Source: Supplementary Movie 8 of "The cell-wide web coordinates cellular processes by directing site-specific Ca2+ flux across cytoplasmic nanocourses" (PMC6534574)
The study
The authors image calcium in smooth muscle cells freshly isolated from rat pulmonary arteries, and ask how signals are organised in different parts of the cell, including the narrow cytoplasmic spaces within infoldings of the nuclear envelope (called nuclear nanocourses).

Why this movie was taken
It follows a small nuclear region of a cell exposed to Maurocalcine, a scorpion venom peptide that activates ryanodine receptor type 1, a calcium release channel (300 nM in the paper's experiments). The cell is loaded with Fluo-4, brighter when calcium rises. One panel shows a 3D intensity map: the base is the image plane, printed as 2.2 by 2.3 microns; height and colour both give Fluo-4 intensity (axis 168.4 to 643.5, arbitrary units; dark blue low, yellow to white high). Nucleoplasm fluorescence was set to zero. Confocal images in the study were taken about every 2 s; no clock is printed and the moment of drug addition is not marked.

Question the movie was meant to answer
Does Fluo-4 signal in this region change over time with Maurocalcine, and if so, where and how?

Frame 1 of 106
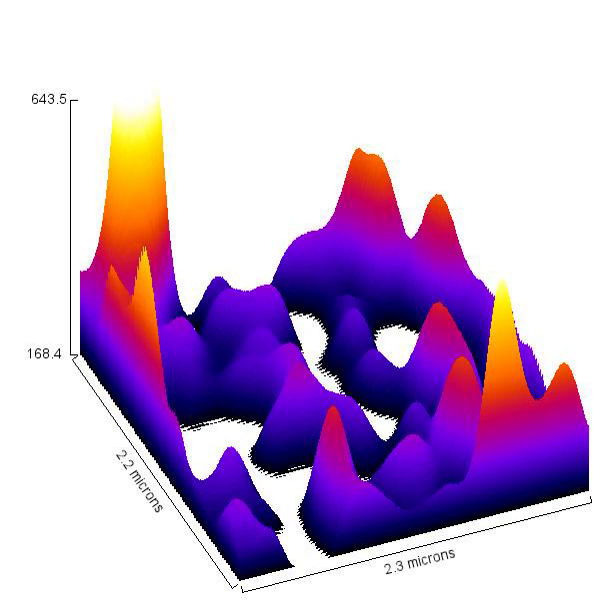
This patch of an arterial smooth muscle nucleus, about 2 microns across, is threaded by nanocourses, where the nuclear envelope folds inward and carries narrow strips of cytoplasm into the nucleus. The envelope's lumen is continuous with the sarcoplasmic reticulum, a calcium store filled by SERCA pumps and emptied through channels such as ryanodine receptors. If RyR1 sits in the infolded membrane, it could release calcium into a cleft so narrow that the ion builds up beside the channels before buffers and pumps clear it. Maurocalcine, which binds RyR1 and favours its opening, tests whether these clefts can generate their own signals.

Calcium signal is already uneven here: one site at the region's edge exceeds the top of the Fluo-4 scale, several others are intermediate, and much of the interior forms low ridges. Peaks and troughs lie within a few hundred nanometres of each other, consistent with local release or confinement. Fluo-4 is not ratiometric, however, so more dye or a thicker cleft could also make a peak. The gaps are nucleoplasm set to zero, so they do not show that it lacks calcium. Because drug addition is unmarked, this may not be a resting state; changes at individual sites over time will be more telling.

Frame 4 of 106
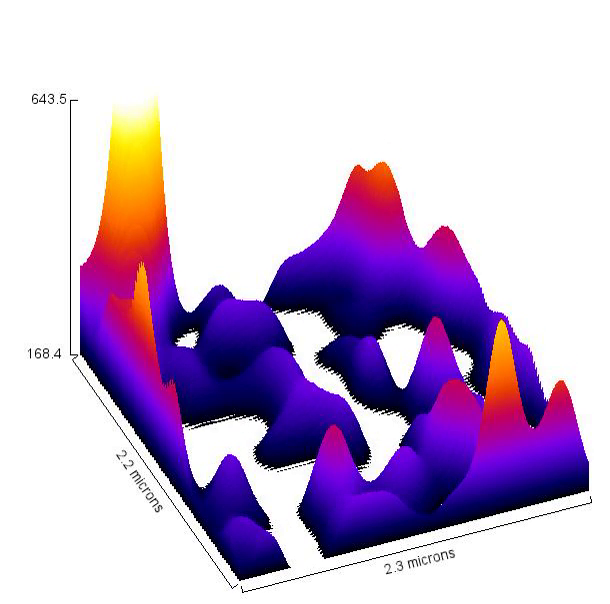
The nanocourses hold a site-specific calcium pattern over these few frames (about 6 s, if each is one confocal scan), with no sign yet of a Maurocalcine-driven release. The brightest edge site stays above the scale, and the other main peaks keep their positions while their heights waver. Local calcium that persists this way would need continuing leak balanced by pumps and buffers, but uneven dye or cleft thickness would look equally stable.

The region ends dimmer. The tall peak near the opposite edge drops mostly in the first step and then holds, while in the last step about four-fifths of the region falls together; the interior ridges end roughly a quarter to a third lower above the display floor than they began. Before that step neighbouring sites rise and fall out of step, as photon noise or small local calcium fluctuations would. The shared fall points to a common cause, such as a small focus change or a dip in bulk calcium; slight bleaching is possible too.

The gaps also change outline between frames, too fast for the envelope to refold. Their borders therefore probably follow a signal threshold, so my earlier reading of every gap as nucleoplasm was too firm.

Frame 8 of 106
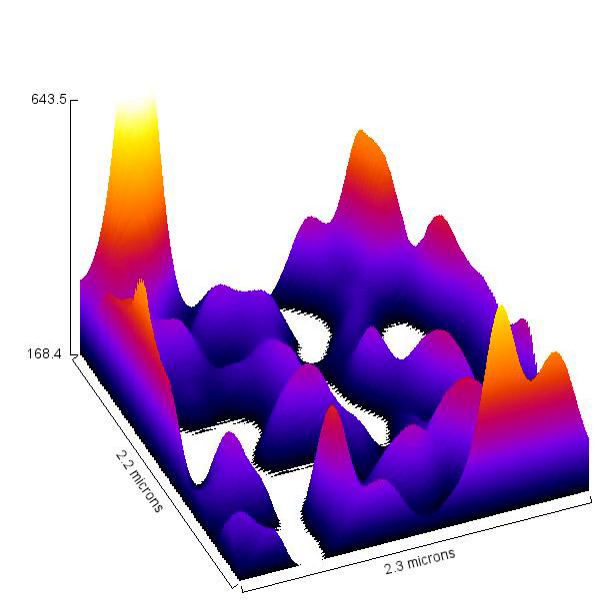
The nanocourse region regains the Fluo-4 signal it lost over the first frames; this is a recovery rather than a new calcium rise. After a further slight dip at frame 5, about four-fifths of the region brightens by frame 8, yet its average only returns to about the frame 1 level. The interior ridges climb over about three frames, most clearly at the mid-region mound, while the double peak on the far edge and the corner site near the tallest front peak rise mainly in the last step. Because many separated sites gain together, independent noise explains this less well than it did the earlier wavering.

RyR1 opening in the infolded membrane could produce such a gain if release began to outpace SERCA uptake, but calcium entering from the surrounding cytoplasm or a slight focus change could too, and either could also reverse the shared fall seen before. The gain is not uniform: one interior peak falls. The edge site remains above scale, so any rise at its summit is hidden.

Some gaps narrow and a low bridge joins the interior to the far ridge, supporting a signal threshold rather than moving envelope. Only a level above the starting one that lasts would count as a response.

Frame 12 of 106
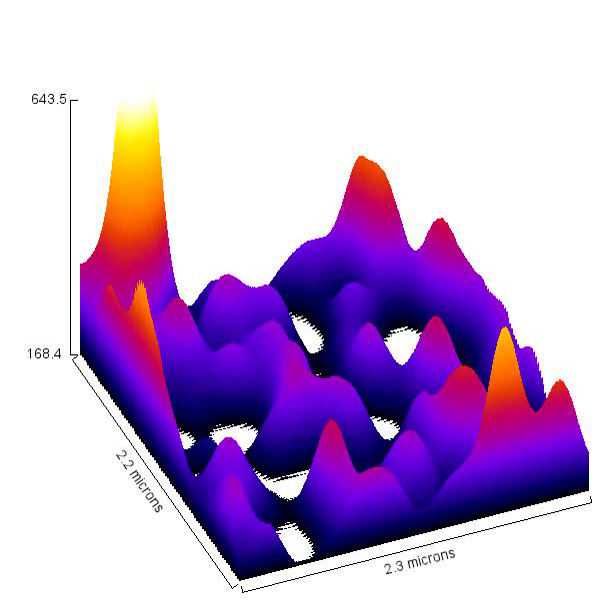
The nanocourses did not hold the recovery seen at frame 8: signal sagged across much of the interior over the next two frames, then climbed again over the last two. The region's average ends close to where the movie began, so these swings still look like fluctuation about a steady level, not the start of a Maurocalcine response.

The second climb is mostly in the low interior ridges and the near-corner site, which now stand somewhat above their frame 8 level. Separate mounds merge, and weak signal bridges the gap between that corner and the neighbouring front peak. Yet the tall far-edge peak and the bright opposite corner remain lower than before. A focus shift or calcium entering from bulk cytoplasm could still act unevenly, but uniform brightening is ruled out.

Intermittent RyR1 release into the dimmer clefts, cleared by buffers and SERCA, could give this pattern. In these myocytes, hotspots already fluctuate over seconds without any drug, and blocking RyRs abolishes this [PMC7587525], so such swings need no Maurocalcine. Noise also matters most where signal is low. The saturated site stays off scale and uninformative at its summit. The test is whether the interior stays raised.

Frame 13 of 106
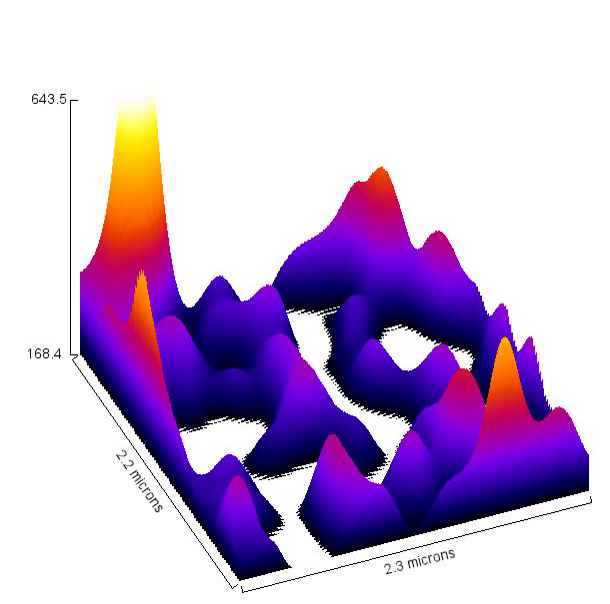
The nanocourses lost the second rise within a single step (about 2 s if each frame is one scan), so the interior did not stay raised and frame 12 offers no better evidence of a Maurocalcine response than frame 8. The interior ridges and the far-edge and opposite-corner peaks sink together. The weak bridge beside the near-corner site is gone, and gaps join into a continuous trough. Small losses in clefts already near the display threshold can open such gaps without the envelope moving.

Two seconds is ample for buffers and SERCA to clear a brief local release. A fall shared by so many sites, though, could equally reflect bulk cytoplasmic calcium or a slight focus change. It is not uniform: the near-corner site barely changes, the tallest front peak dips only slightly, and the second peak on the saturated site's edge rises a little. The stable positions of the main peaks still fit fixed clefts with fluctuating calcium, but dye distribution would give the same map.

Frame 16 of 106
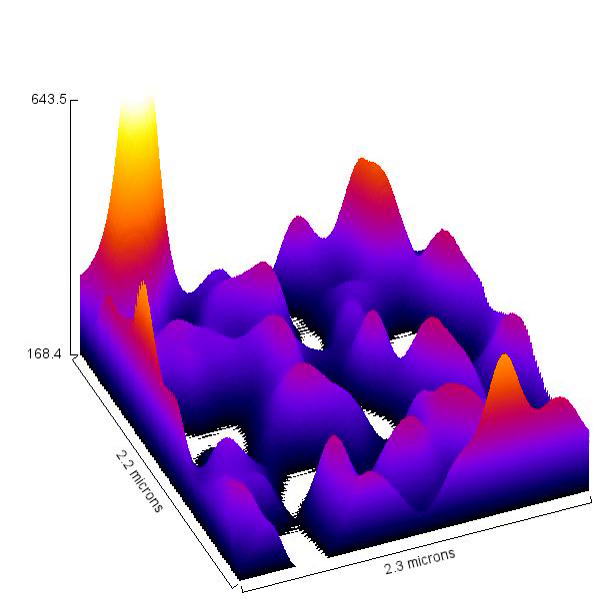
The nanocourse region brightens for a third time, with most of the gain in the last step, after two frames in which sites moved in different directions. The far-edge shoulder becomes a separate peak first. Signal then bridges the trough between interior clefts, and finally the interior ridges and the paired mounds beside the far ridge climb together, leaving only small gaps.

The dim clefts gain most, while the tallest front peak and the second peak on the saturated site's edge end slightly lower. A uniform proportional gain in Fluo-4 would have lifted those peaks most, so the pattern looks more like added low-level signal between them. RyR1 release within dim clefts, spreading before buffers and SERCA remove it, could do this. So could calcium rising in adjacent nucleoplasm above the zeroing threshold, or a small focus shift that blurs peaks into troughs.

Two earlier rises faded, so this is not yet a Maurocalcine response; persistence would strengthen the case.

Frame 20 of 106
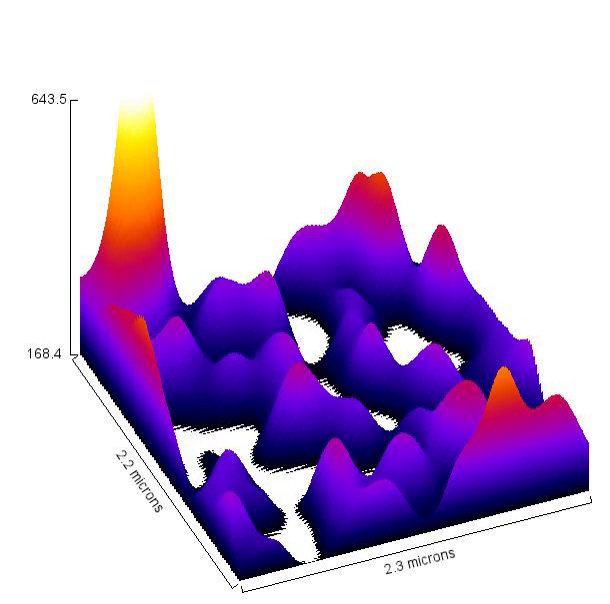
The nanocourses produce their strongest shared calcium signal so far, but it is brief. The third rise is already fading a step after frame 16, then Fluo-4 jumps across the interior and front-edge sites at frame 18 and falls back within one step. By frame 20 the interior is dimmer than at frame 16, with wider gaps.

This flash differs from the third rise: the mid-region mound, near-front sites and tallest front peak climb while the troughs between them fill. A focus shift that merely blurred peaks into troughs would lower the peaks, so that explanation weakens. The far edge gains much less and its outer end dips slightly, which argues against a uniform flicker in illumination.

A short burst of RyR1 release, cleared by buffers and SERCA, would fit, but so would a brief calcium rise in bulk cytoplasm. One scan cannot separate them or exclude movement. Repeated flashes at these sites would better support Maurocalcine-driven release than a sustained climb, which is not seen.

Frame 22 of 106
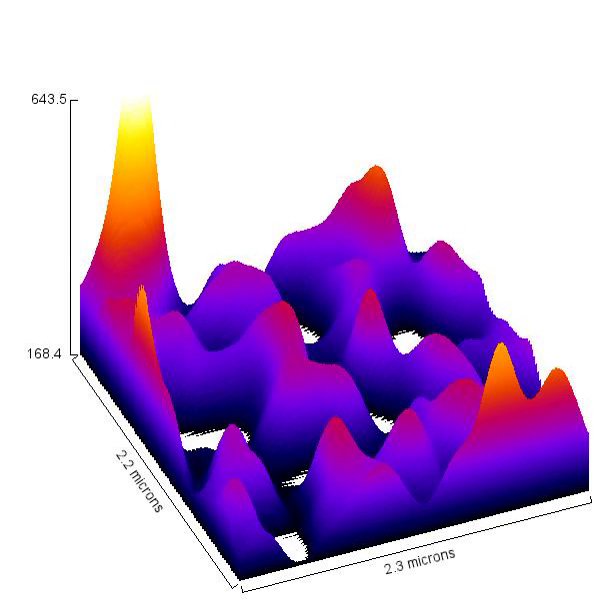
The nanocourses regain calcium signal within two steps of the flash, and this time the rise builds over both instead of appearing in a single scan. In the first step, the mid-region mound and the interior peak behind it begin to climb, the corner beside the tallest front peak rises, and signal bridges the trough by the near-corner site. In the second, the interior ridges merge into a broad, brighter mound, and the tallest front peak and the second peak on the saturated site's edge follow.

A return in the interior and front-edge clefts fits renewed RyR1 release, with calcium accumulating faster than buffers and SERCA remove it. Peaks and troughs rise together, so defocus alone is unlikely. Meanwhile the outer far-edge peak falls, and the saturated site's visible flanks narrow slightly, arguing against uniform brightening or an even calcium rise throughout the region. A small movement or uneven spread from bulk cytoplasm remains possible. This recurrence modestly strengthens the case for Maurocalcine-driven release, but earlier rises also faded.

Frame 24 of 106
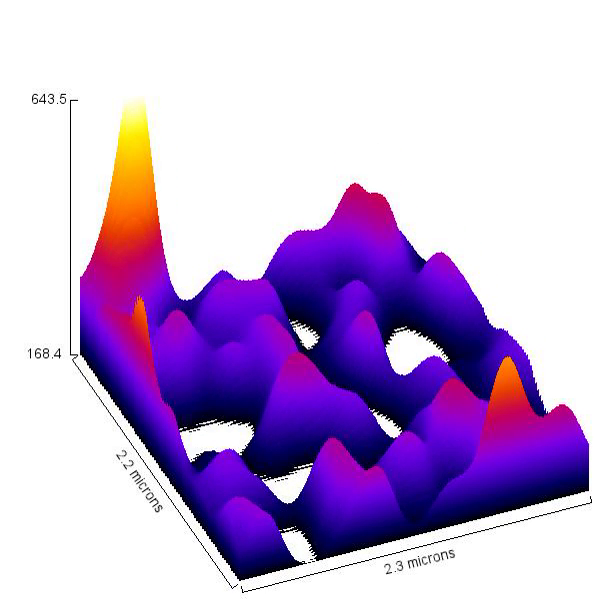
The nanocourses lose the renewed calcium signal over two steps, so the recurrence seen at frame 22 was another transient, not the start of a sustained Maurocalcine response. The interior goes first: the mid-region mound splits back into separate peaks, and the trough by the near-corner site reopens. The tallest front peak and near-front site hold through that step, then fall in the next, together with the corner beside them and the far-edge peak.

This stagger argues against an even drop in illumination and would fit clefts clearing calcium at different times as release subsides and SERCA and buffers catch up. But the fall now reaches nearly the whole region, and the saturated site narrows near the top of the scale, so it probably dims too. Declining bulk calcium or a focus shift therefore remains plausible. Local exceptions persist: the ridge behind the tallest front peak dips and recovers, so noise or small independent fluctuations still contribute.

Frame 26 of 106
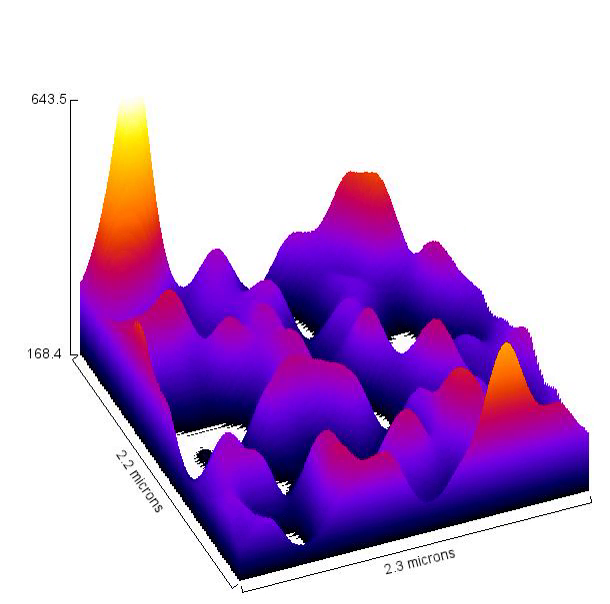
The nanocourses gain calcium signal again within two steps of the last fall, in a rise about as widespread as the one at frame 22 and ending slightly higher. The far-edge peak, which gained little in the flash, climbs first, together with the interior mound in front of it and the smaller front-edge sites. In the next step the mid-region mound swells into a broad plateau as its weak shoulder fills, a separate peak rises near the saturated site, and gaps shrink.

Staggered gains at different sites would fit RyR1 release starting in some clefts and then in others, with SERCA and buffers clearing it between episodes. Calcium spreading unevenly from bulk cytoplasm, or slight movement, could produce the same sequence. Two sites do not share the gain: the second peak on the saturated site's edge and the near-corner mound end no higher or slightly lower, so uniform brightening is excluded. Repeated rises make fluctuating release more plausible, but without a pre-drug baseline they cannot be assigned to Maurocalcine.

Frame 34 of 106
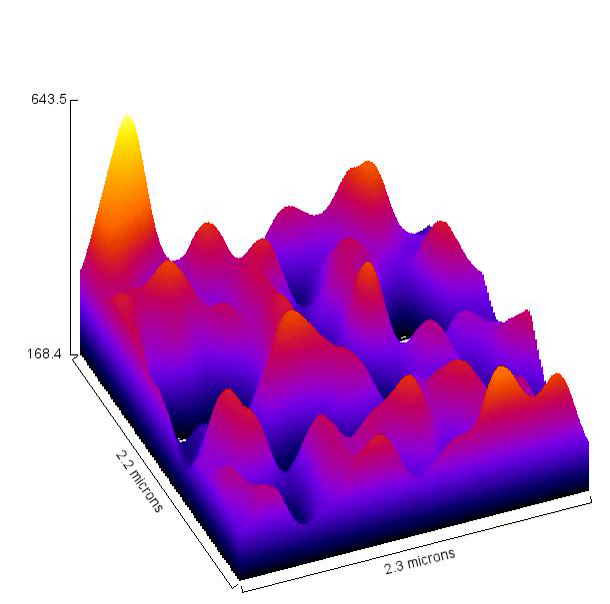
The nanocourses now raise calcium across nearly the whole region, in the broadest and longest climb so far. Unlike earlier gains, the one at frame 26 was largely kept: interior sites wavered and some gaps reopened until about frame 30, but the region's average stayed above its frame 24 level. Fluo-4 then climbs over roughly four steps (about 8 s, if each is one scan). The mid-region mound leads, the interior peaks behind it follow, and the near-corner mounds rise most at the end. Almost every trough now lies above threshold.

This order would fit RyR1 release outpacing SERCA and buffers in several clefts, with calcium spilling into the spaces between, possibly nucleoplasm. A general cytoplasmic calcium rise could also do it. Meanwhile the saturated site drops below the top of the scale, so its summit is readable at last, and the tallest front peak is lower than at frame 26. Local store depletion could explain that, but so could a focus shift, though blurring alone would not raise the interior peaks. A gain that survives its own fluctuations makes this the best candidate yet for a Maurocalcine response.

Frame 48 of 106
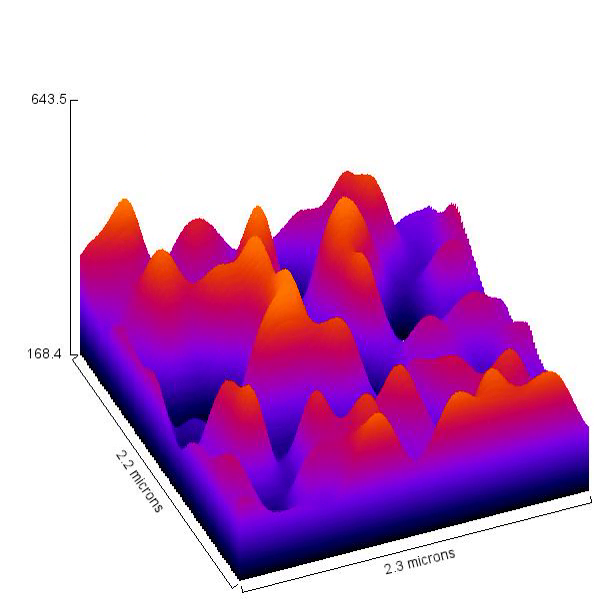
The nanocourses now shift their calcium signal from the edge into the interior while the whole region swings sharply. The broad rise peaks at frame 35, loses much of its gain in one step, then surges at 38 and 39, drops at 40 and rebounds at 41. In each of the main steps more than nine-tenths of the region moves the same way within about 2 s. After a further sag to 43 it climbs to 47 and stays high at 48. Even the low points keep a gain: the average at 36 is above that before frame 31, and 40 and 43 are higher again. By 48 the mid-region mound and the peaks behind it and before the far ridge stand well above frame 34.

Repeated RyR1 release outpacing SERCA could feed this rising floor, but swings shared by bright and dim sites alike fit a common input better, such as bulk cytoplasmic calcium or focus.

Meanwhile, the formerly saturated edge site falls steeply, mostly by frame 41, to about the level of the interior peaks. Bleaching or a uniform cytoplasmic rise cannot explain these opposite trends. Local store depletion might; so might a change of focal plane, since the map of peaks itself is being replaced without sliding sideways.

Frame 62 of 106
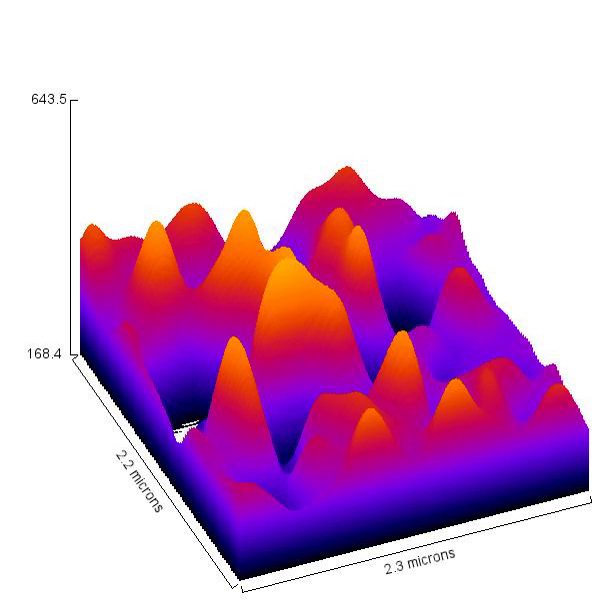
The nanocourses now hold their interior calcium gain rather than losing it after each rise, which supports a sustained response to Maurocalcine. The mid-region mound dips no more than slightly below its frame 48 height, around frame 52, and its shoulder fills into a broad plateau by frame 62. The site in front of it wavers until it flashes at 60, then settles above where it began. The region as a whole gains little over this interval.

Two kinds of surge ride on this plateau. Around frame 50, sites across the interior and edges rise together and are back down by 52, so bulk calcium or focus could contribute. At 60, the front site and the peaks behind the mound shoot up while several small front-edge sites sink, which a shared cytoplasmic rise explains poorly. Clustered RyR1 release into particular clefts probably fits better. Deep gaps persist beside these tall peaks, consistent with confinement. The paired peaks before the far ridge surge but gain nothing lasting, so clefts differ; slow focal drift still cannot be excluded.

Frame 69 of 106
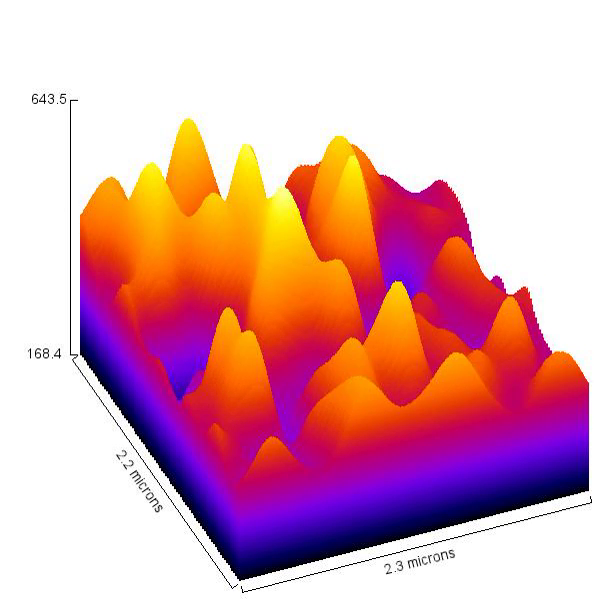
The nanocourses now carry calcium well above the frame 62 plateau in a rise reaching almost the whole region, the strongest evidence yet for a sustained response to Maurocalcine. The interior leads: the mid-region mound and the peaks around it jump within the first two steps and stay high, whereas front-edge sites waver until a last, nearly general surge. The paired peaks before the far ridge climb early and stay up, so my frame 62 view that they gain nothing lasting no longer holds.

Trough floors also rise, but less than the main peaks. RyR1 release outpacing SERCA, with calcium spilling from the clefts, could produce this, so confinement looks less complete than I suggested. A bulk cytoplasmic rise filling the same clefts would look similar, particularly in the shared last step, which is still unconfirmed. Defocus is unlikely: the mound's plateau resolves into a tall peak and separate shoulder, and the site in front becomes double.

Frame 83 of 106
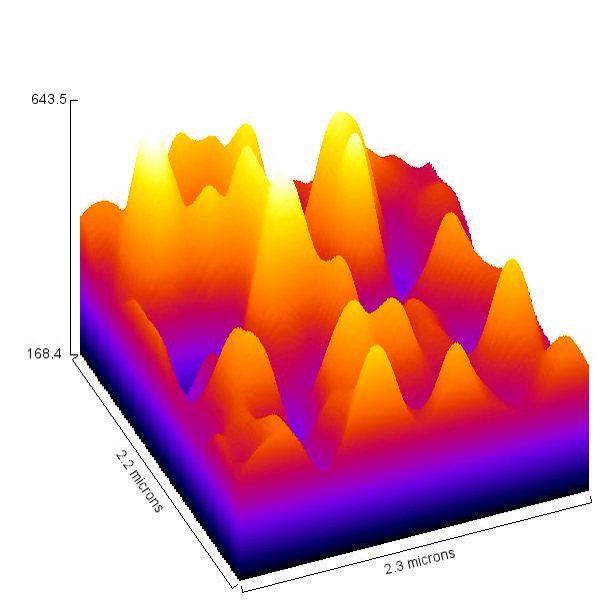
The nanocourses sustain the interior calcium rise and push it higher, even though the near-general surge at frame 69 had receded a step later. The mid-region peak and a second interior peak toward the side edge climb in uneven steps and begin to touch the top of the Fluo-4 scale from about frames 72 to 76, hiding further gains there. The paired peaks before the far ridge also stay high, and their tip reaches the limit at 72 and 76.

Wider surges at 76 to 77 and 81 to 82 fill many troughs, but deep gaps reopen at 78 and partly again at 83. At 82 the site in front of the mound flares to near the top of the scale for a single frame, far more than its neighbours, as it did at 60. A burst of RyR1 release in that cleft, cleared by SERCA and buffers within a scan, would fit. The shared swings may owe more to bulk cytoplasmic calcium or focus.

Other front-edge sites change separately: one broad mound sharpens into a taller peak while an interior neighbour falls. The site in front of the mound alternates between double and single outside its flare, so its splitting was poor evidence against defocus. Persistence now favours a Maurocalcine response, though without a marked baseline it is not proof.

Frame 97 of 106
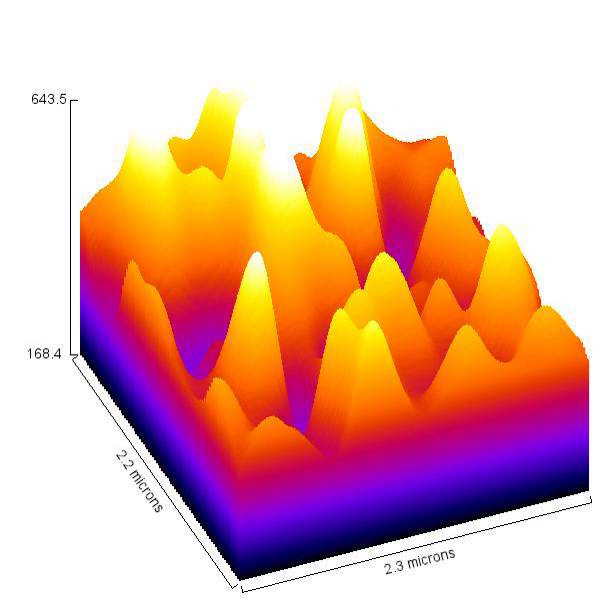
The nanocourses end this interval with their strongest sustained calcium signal so far, although the climb is not smooth. Fluo-4 surges at 85 and slightly higher at 90, but falls back by 88 and 92 to near its frame 83 level, with deep gaps reopened. It then rises across nearly the whole region by 95 and stays there at 97. The mid-region peak, its interior neighbours and the paired peaks reach or approach the top of the scale, so their true gains are hidden.

The dim far corner and the trough floors brighten too, and about nine-tenths of the region ends above frame 83. A bulk cytoplasmic rise or calcium spilling from the clefts therefore probably contributes. The site in front of the mound sharpens again and climbs close to the scale limit in the last step while the gap beside it stays low. It flared the same way at 60 and 82, so this is a recurrent hotspot and not a newly recruited cleft; local bursts of RyR1 release outpacing SERCA would fit. This supports a sustained Maurocalcine response with surges on top, though the last step still needs to persist.

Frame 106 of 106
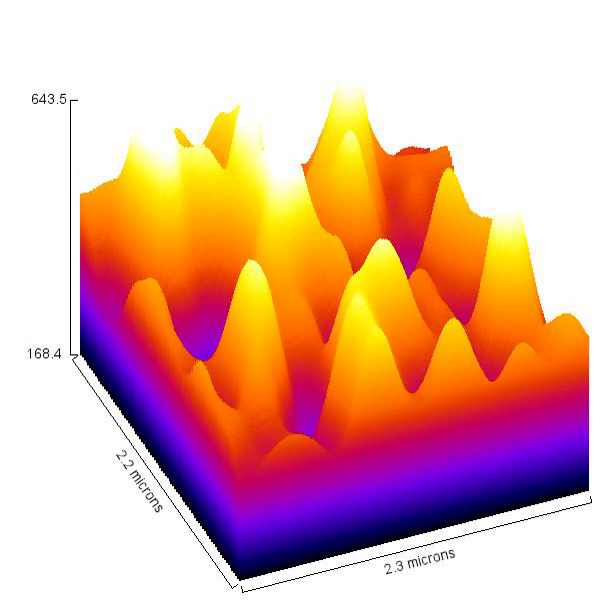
The nanocourses end the movie with calcium still high, after the largest shared surge of the whole recording. At frame 98 nearly every site jumps within one step, by about a seventh of the display range, and dim troughs gain about as much as unsaturated peaks. Signal then falls back, fastest at 99, until by 103 the front-edge peaks have shrunk and deep gaps have reopened. A smaller, nearly general rise follows at 104, and by 106 the region's average is close to that at 97, so the high level holds but little is added to it.

An equal increment at bright and dim sites suggests a signal common to the region: bulk cytoplasmic calcium, nucleoplasmic calcium or out-of-focus light. Release confined to separate clefts explains it poorly, and a proportional change in illumination would have raised the peaks more. Clefts still differ beneath it. A side-edge peak repeatedly reaches the scale limit, the site in front of the mound stays tall, and low-signal gaps persist between tall sites, so local RyR1 release outpacing SERCA probably still contributes. The brightest interior peaks stay at the top of the scale, hiding any further gain. Fluo-4 therefore rises unevenly and lastingly, as expected of Maurocalcine, but without a marked baseline or focus control the cause remains inferred.

